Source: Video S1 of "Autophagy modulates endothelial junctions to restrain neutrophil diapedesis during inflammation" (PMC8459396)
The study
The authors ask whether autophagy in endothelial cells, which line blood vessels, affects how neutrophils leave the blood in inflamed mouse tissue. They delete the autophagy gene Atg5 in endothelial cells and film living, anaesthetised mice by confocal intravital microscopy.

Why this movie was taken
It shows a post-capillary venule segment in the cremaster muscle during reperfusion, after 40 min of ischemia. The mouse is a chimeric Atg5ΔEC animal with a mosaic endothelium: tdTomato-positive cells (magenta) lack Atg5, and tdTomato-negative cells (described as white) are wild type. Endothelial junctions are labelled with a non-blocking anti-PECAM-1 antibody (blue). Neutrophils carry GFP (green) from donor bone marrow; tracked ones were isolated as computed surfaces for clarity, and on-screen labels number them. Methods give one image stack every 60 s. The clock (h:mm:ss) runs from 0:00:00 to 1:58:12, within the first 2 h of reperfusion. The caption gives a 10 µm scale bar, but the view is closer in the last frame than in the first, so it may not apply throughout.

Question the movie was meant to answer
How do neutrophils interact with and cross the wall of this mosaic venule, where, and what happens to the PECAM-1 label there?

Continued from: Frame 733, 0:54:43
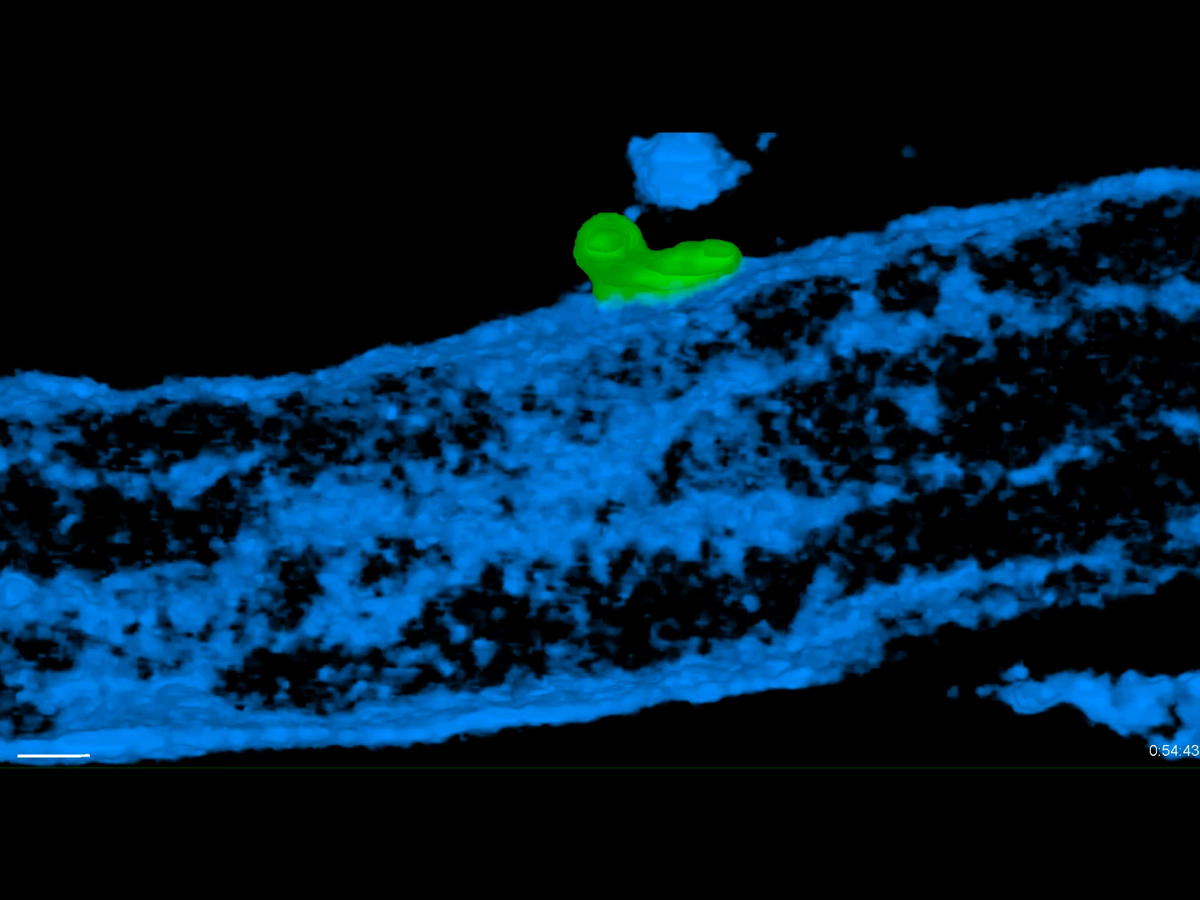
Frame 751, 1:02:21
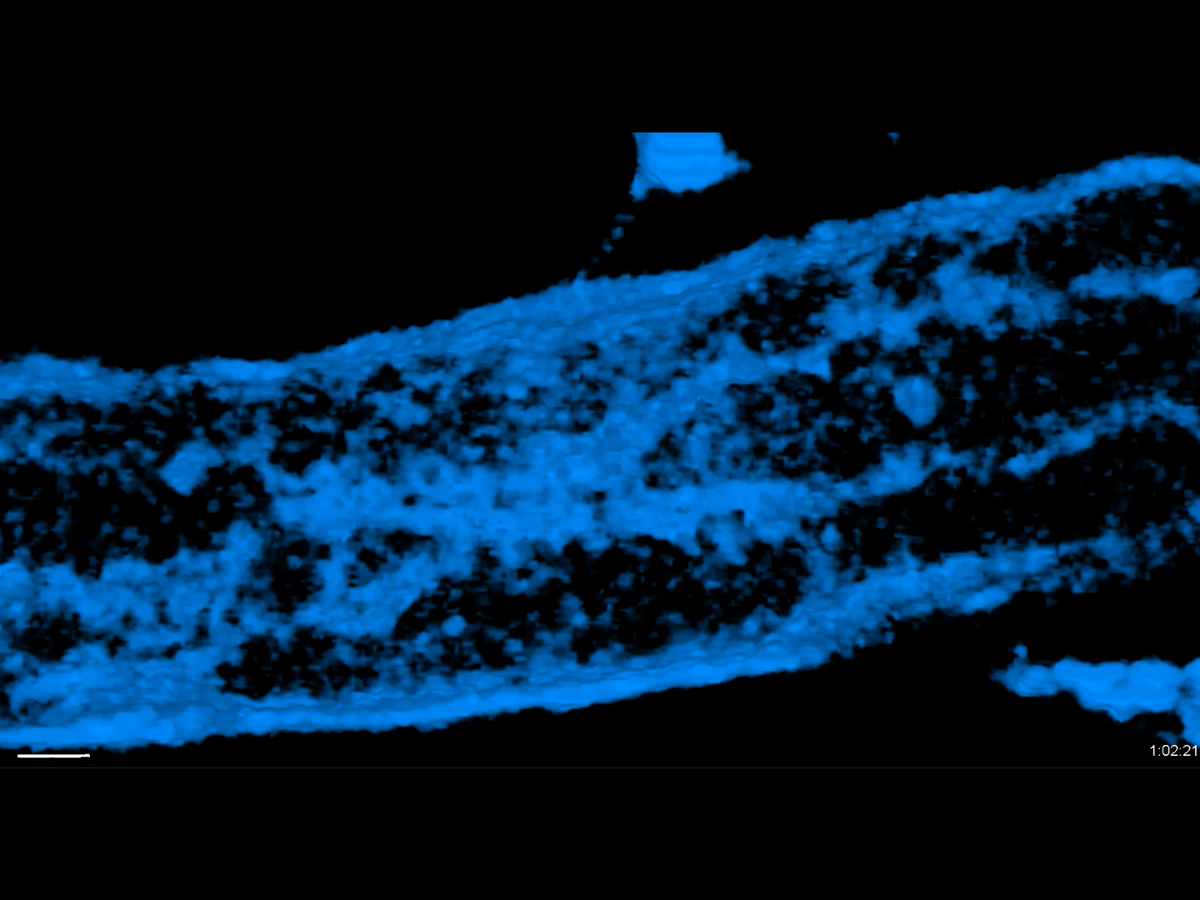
The remaining neutrophil appears to make its second attempt to leave the venule succeed. By 56:25 most of its bulk has flowed into the outward lobe, leaving a short foot on the wall. By 58:07 the body is rounded in the tissue with the foot still attached, and by 58:58 no GFP surface remains. Actomyosin contraction probably pulls such a rear free. Detachment itself is not shown, and the end of tracking could also remove the cell, though the imaged volume's edge lies close by. The cell had spent about 26 minutes outside the endothelium, two to three times as long as the crossings took, so the outer wall layers may have slowed it.

The beaded PECAM-1-positive thread reappears where the neutrophil stood. It was present at 17:02, so it is not a trail left by this cell.

The endothelium keeps the former exit site closed. Elsewhere, a compact PECAM-1-rich spot persists within a PECAM-1-poor cell body, possibly an untracked leukocyte, platelets or a local membrane fold.

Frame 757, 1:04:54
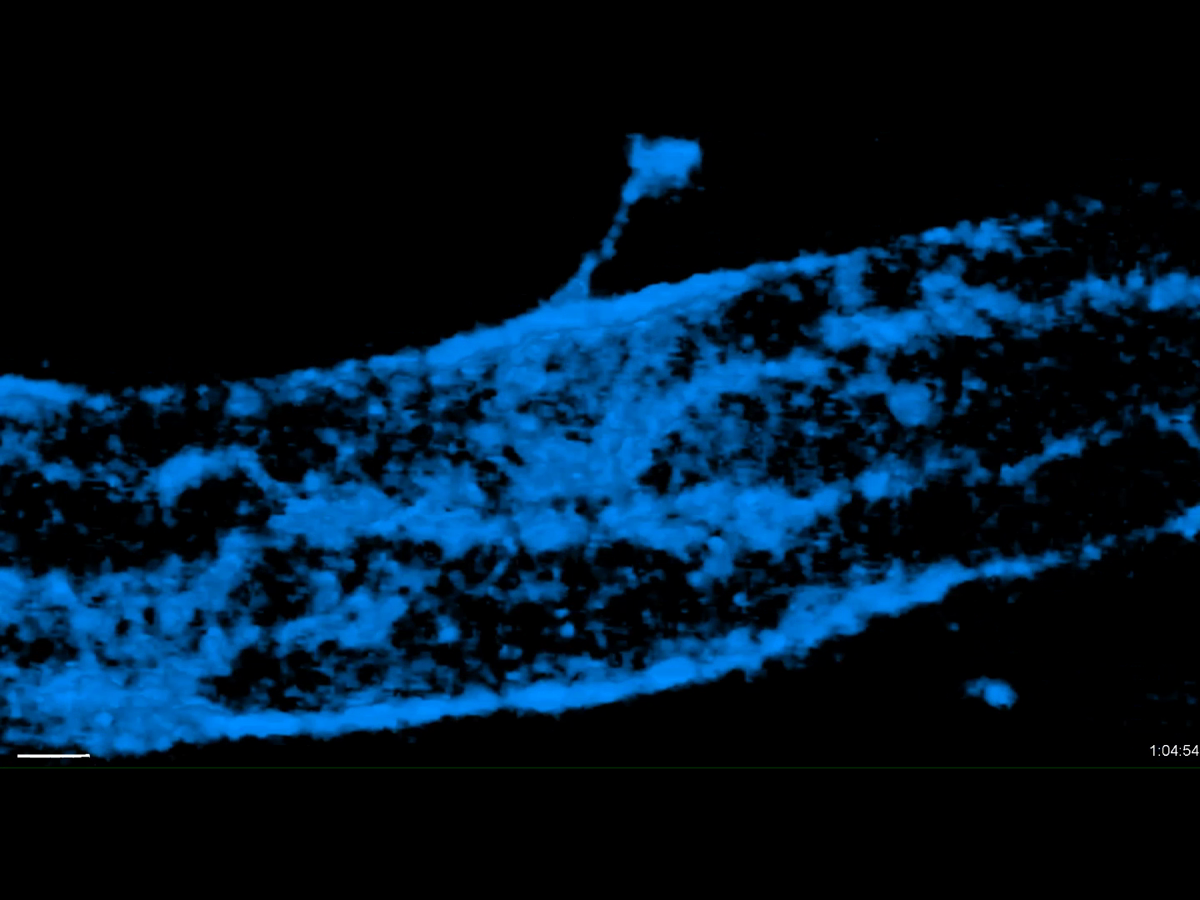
The endothelium keeps its junctions closed while the tissue shifts in depth again. Between 1:03:12 and 1:04:03 both flanks of the venule thin, and the neighbouring capillary segment shrinks to a small oval in the same step. Inside the wall, the broad PECAM-1-rich bands and the PECAM-1-poor cell bodies keep their layout. A separate capillary losing signal together with the flanks argues against junctional PECAM-1 loss. No neutrophil is displayed, and the former exit site shows no distinct pore.

The shift brings the beaded thread into better view. It now runs almost unbroken from the perivascular patch to the wall, where it widens into a tapered foot. That makes a real endothelial link, such as a thin or collapsed capillary, likelier than thresholded background, though whether it has a lumen cannot be seen.

The compact PECAM-1-rich spot stays at the same place on its cell body, so it is either firmly attached or part of the endothelium, not a cell rolling past.

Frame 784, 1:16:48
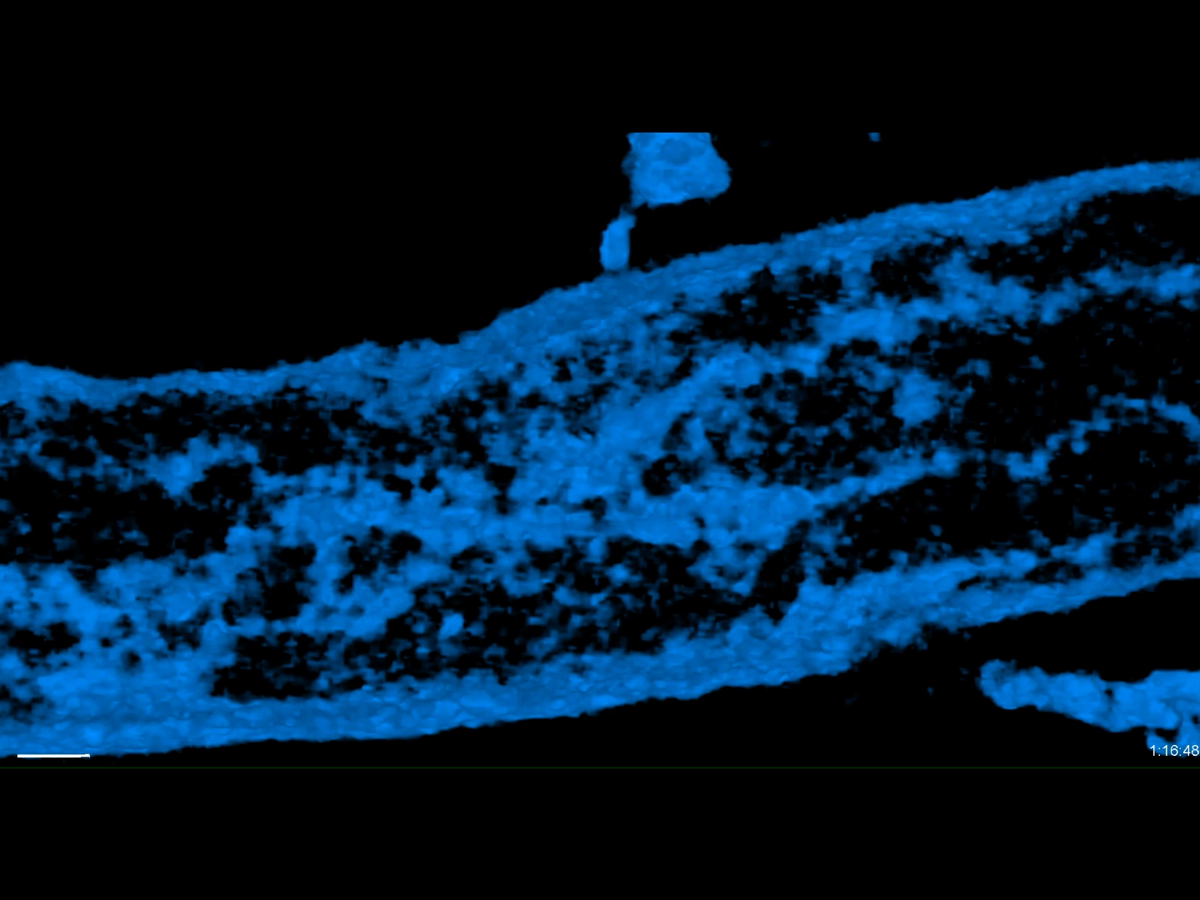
The endothelium keeps its junctional layout for another 12 minutes, while the tissue appears to drift in depth and then return. Until 1:14:15 the venule's flanks thin and break up toward one end, as the neighbouring capillary segment dwindles to nothing and the perivascular patch fades. By 1:16:48 all three are back together, including the outer PECAM-1 strand. PECAM-1 synthesis or delivery would hardly restore separate structures so abruptly, so refocusing or tissue movement is likelier. The wider outline is not dilation, because the inner PECAM-1-rich bands keep their spacing.

The compact PECAM-1-rich spot stays on the same cell body throughout, which favours a stable endothelial feature or a firmly attached cell.

The beaded thread breaks up, leaving its foot as a short rod that stands briefly clear of the wall. My earlier case for a continuous capillary link is therefore weaker; a vessel remnant or separate PECAM-1-positive cell is also possible.

No neutrophil is displayed, and no new lasting pore is evident.

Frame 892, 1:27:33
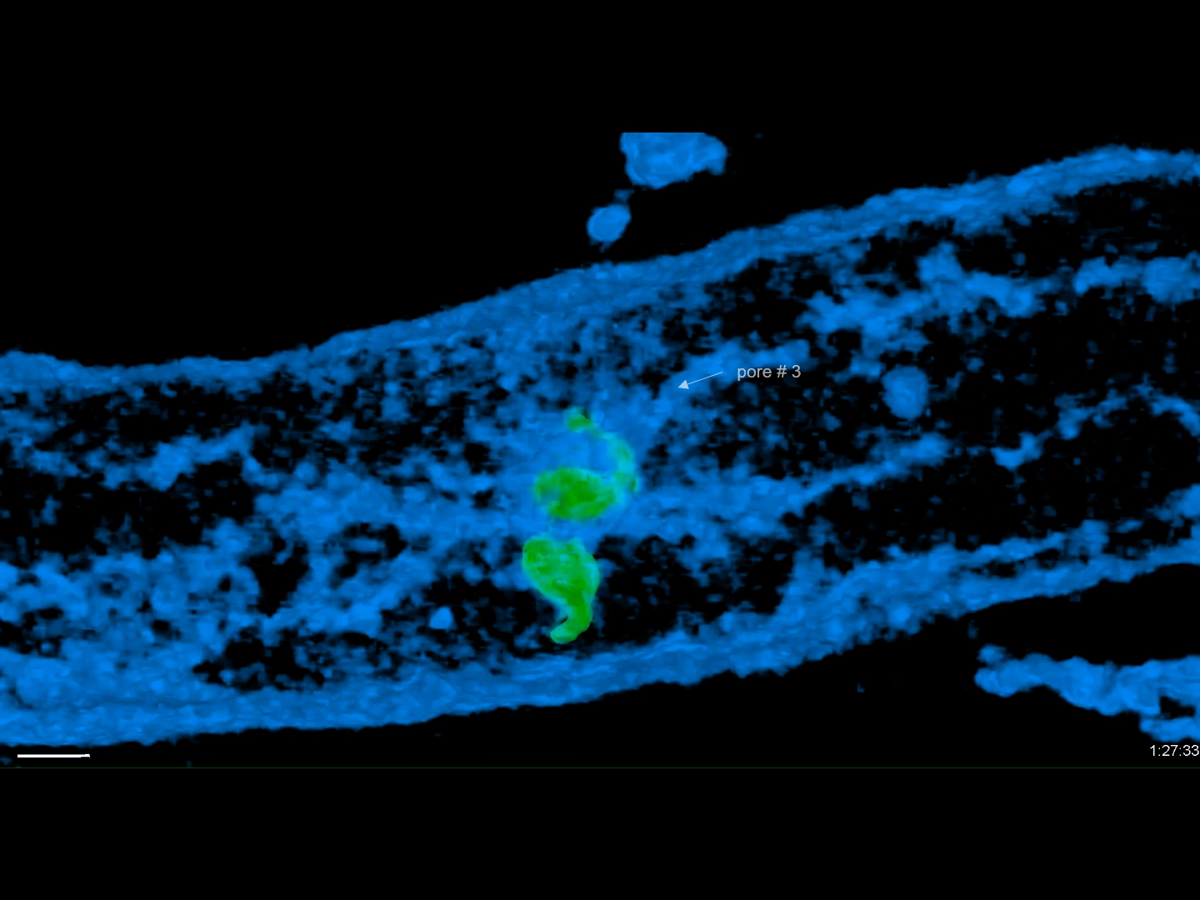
The endothelium lets neutrophil 3 through at a new site, then largely closes it. From 1:21:54 the neutrophil is a rounded body on the near, probably luminal, side, with a small process already showing through the PECAM-1 label. By 1:24:49 the body has shrunk as more GFP spreads in branches beyond the wall. Hiding the cell there reveals a PECAM-1-poor gap a little over half as wide as its remaining body. The gap is ragged and merges with nearby mottling, so it is less certain than the earlier pores, but the site was well labelled just before the neutrophil arrived.

By 1:26:12 nothing is left on the near side, so the crossing takes about four minutes, close to the roughly 6 min reported in other inflamed cremaster venules (PMC6303217). By 1:27:33 GFP lies behind the label as a curved piece and a brighter lobe farther around the vessel, probably one elongated neutrophil crawling beneath the endothelium, though two cells are possible. PECAM-1 at the gap has returned to about two-thirds of its former level, probably as membranes rejoined.

Matched to the starting map, the gap lies beside the oblique band between two Atg5-deficient cells, more than one neutrophil width from the first exit. The same mutant contact may therefore be favoured along its length, although the exact spot is not reused.

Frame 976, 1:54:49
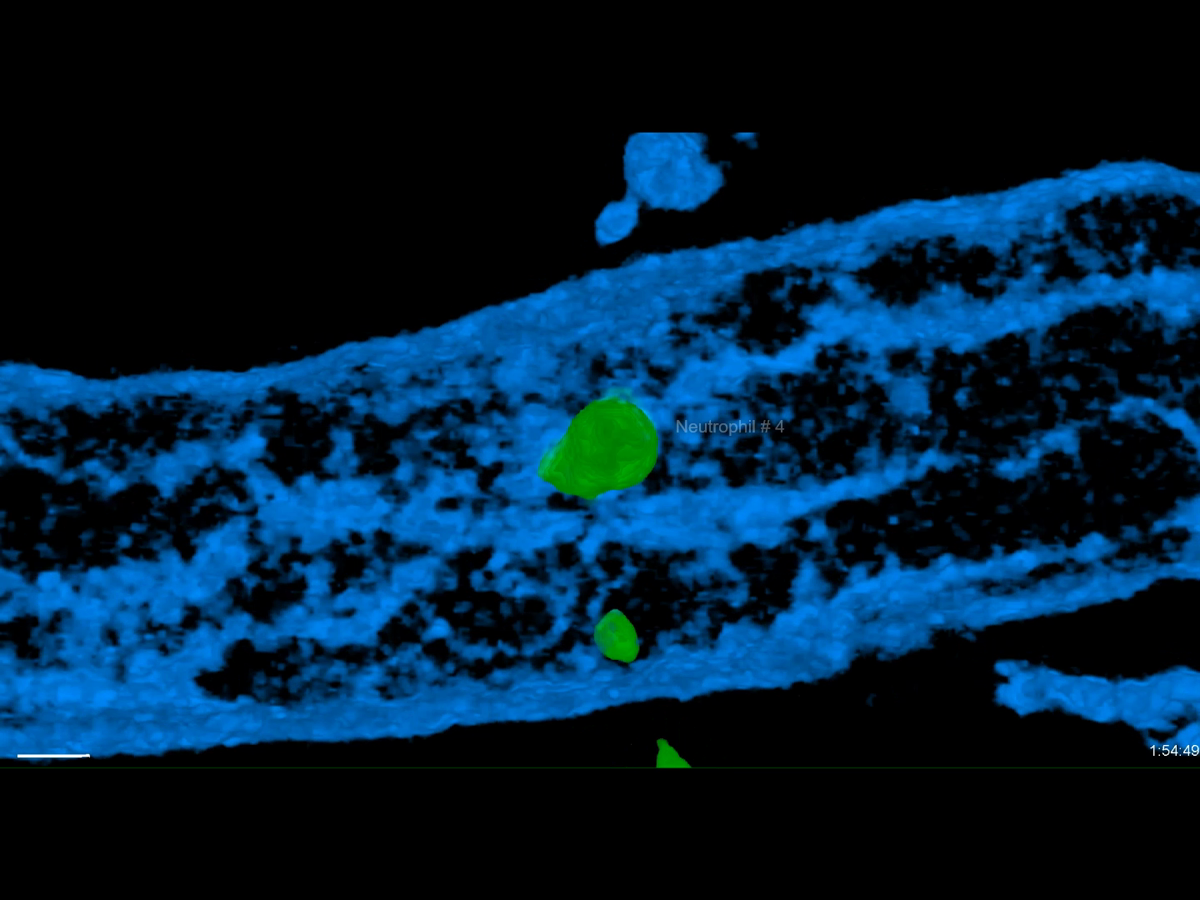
Neutrophil 3 spends this interval working its way out of the venule wall, while the endothelium behind it stays closed until neutrophil 4 arrives near the first exit site. By 1:31:37 neutrophil 3 has moved around the vessel behind the PECAM-1 label, and at 1:37:02 it lies flat along the outer edge as a single GFP surface, favouring one cell over the two I allowed for earlier. It then reverses: from 1:39:03 it slides back around the vessel until, at 1:43:07, all its GFP again lies over the wild-type cell, apparently behind the label. From there it pushes a rounded body into the tissue by 1:46:30. At 1:50:34 it is stretched thin across the flank, probably squeezing past pericytes and basement membrane. Its outer part reaches the edge of the imaged volume, and only small pieces on either side remain at 1:54:49. This step lasts nearly half an hour, about seven times its endothelial crossing. In other venules, neutrophils crawl on pericytes before leaving through gaps between them (PMC6303217).

Neutrophil 4 sits rounded on the near, probably luminal, side, with faint GFP at its margins showing through the label, perhaps early protrusions. No pore is visible yet, because the cell covers the site.

The compact PECAM-1-rich spot has faded, through either detachment or a depth shift.

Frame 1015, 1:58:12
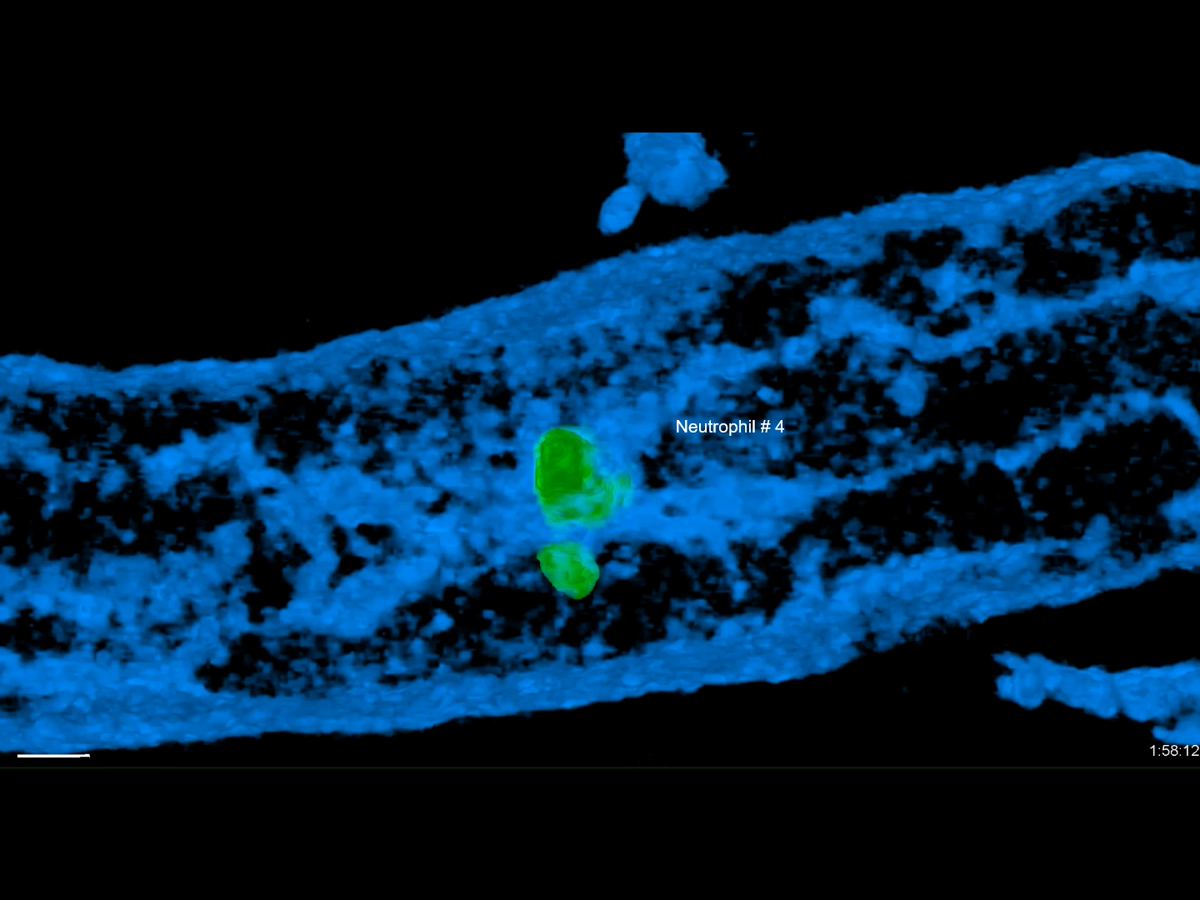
Neutrophil 4 crosses the endothelium at the hotspot but is still partway through when the movie ends. Its near-side body becomes smaller and more angular by 1:57:03 and smaller again by 1:58:12, while more GFP appears behind the PECAM-1 label. The second piece farther around the vessel is probably its leading part, with the link hidden behind a PECAM-1-rich band, though a separate cell is possible.

With the cell hidden at the same clock time, 1:58:12, the authors' fourth pore is plain: a PECAM-1-free hole about as wide as the remaining near-side body, and the largest of the four. A strand of label crosses its margin. Within matching error it lies at neutrophil 1's exit, about an hour and a half after that crossing. The first site had regained its PECAM-1 in between, so the location was reused, not a pore held open. The starting map puts it mainly in Atg5-deficient territory, close to the wild-type border. Resealing is not shown.

Neutrophil 3's wall-side piece is gone by 1:55:52 and its outer piece by 1:57:03, so it probably freed its rear and left the imaged volume.

The compact spot sharpens again in place, so my suggestion that it had detached now looks unlikely.

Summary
Post-capillary venules let neutrophils leave the blood by opening endothelial junctions briefly and then closing them. At 0:00:00, Atg5-deficient (tdTomato-positive) and wild-type cells share this venule. PECAM-1 is abundant in both territories once tdTomato is hidden (3:34), and no lasting opening appears through 18:43.

Neutrophil 1 arrives by 19:33 and at 22:12 occupies a PECAM-1-free pore under half its width. At 28:12 a PECAM-1-positive bridge separates two pores, the second apparently used by neutrophil 2. Both cells are through by 32:37, and PECAM-1 covers both sites again by 36:52. One neutrophil goes from view by 45:22. The other stays along the outer wall and disappears by 58:58, probably into the tissue.

Neutrophil 3 crosses more than a cell's width away between 1:21:54 and 1:26:12, through a ragged gap that largely refills by 1:27:33. It then spends about half an hour leaving the outer wall, sliding back once. At 1:58:12 neutrophil 4 is partway through a pore at neutrophil 1's old exit. Tissue movement probably explains many of the larger PECAM-1 changes elsewhere.

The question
Partly answered. Neutrophils cross within a small region rich in PECAM-1, squeezing through small pores. The label is locally cleared during passage, as the views with cells hidden show (22:12, 28:12, 1:24:49, 1:58:12). Pores 1, 2 and 4 are sharply bounded; gap 3 is less distinct. The label returns fully at sites 1 and 2 and mostly at site 3. Resealing after neutrophil 4 is not shown.

tdTomato is off during the crossings, so genotype comes from matching positions to 0:00:00. Pores 1 and 4 lie mainly in Atg5-deficient territory close to a wild-type border, and gap 3 lies beside the contact between two mutant cells. Pore 2 falls on the wild-type cell's outline, probably a mixed border; the authors' companion movie labels such a border as Atg5-deficient. No displayed neutrophil clearly crosses between two wild-type cells. Four selected cells in one venule cannot show that Atg5 loss causes this preference, or distinguish PECAM-1 displacement from internalisation.

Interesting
1. The outer wall may be the slower barrier. The neutrophils cross the endothelium in about 4 to 13 minutes, but two linger 26 to 30 minutes outside it; another leaves in about 12. Confidence is moderate, because identities blur and pericytes are unlabelled. Labelling pericytes and basement membrane, and tracking every neutrophil, would test this.

2. The hotspot outlasts its pores. Neutrophil 4 reuses neutrophil 1's exit about 85 minutes after it resealed, while the label there was intact in between. A lasting cue may remain, such as chemokine, ICAM-1 or a weak spot in the basement membrane. Reuse of the position is clear; the cause is a guess. Imaging these cues before and after crossing, and blocking each, would help.

3. PECAM-1 thins over the mutant cell areas around the hotspot but not along the bands. Label covers about 95% of this zone before neutrophil 1 arrives, 75% at 28:12 and 60% near 1:24:49, then recovers only partly, while the bands stay mostly as strong. Junctional or surface membrane might be redistributed or internalised. Confidence is low, since depth shifts, bleaching, antibody loss or a display threshold could mimic it. Raw-intensity measurements with a second junction marker, including in venules without neutrophils, would test it.

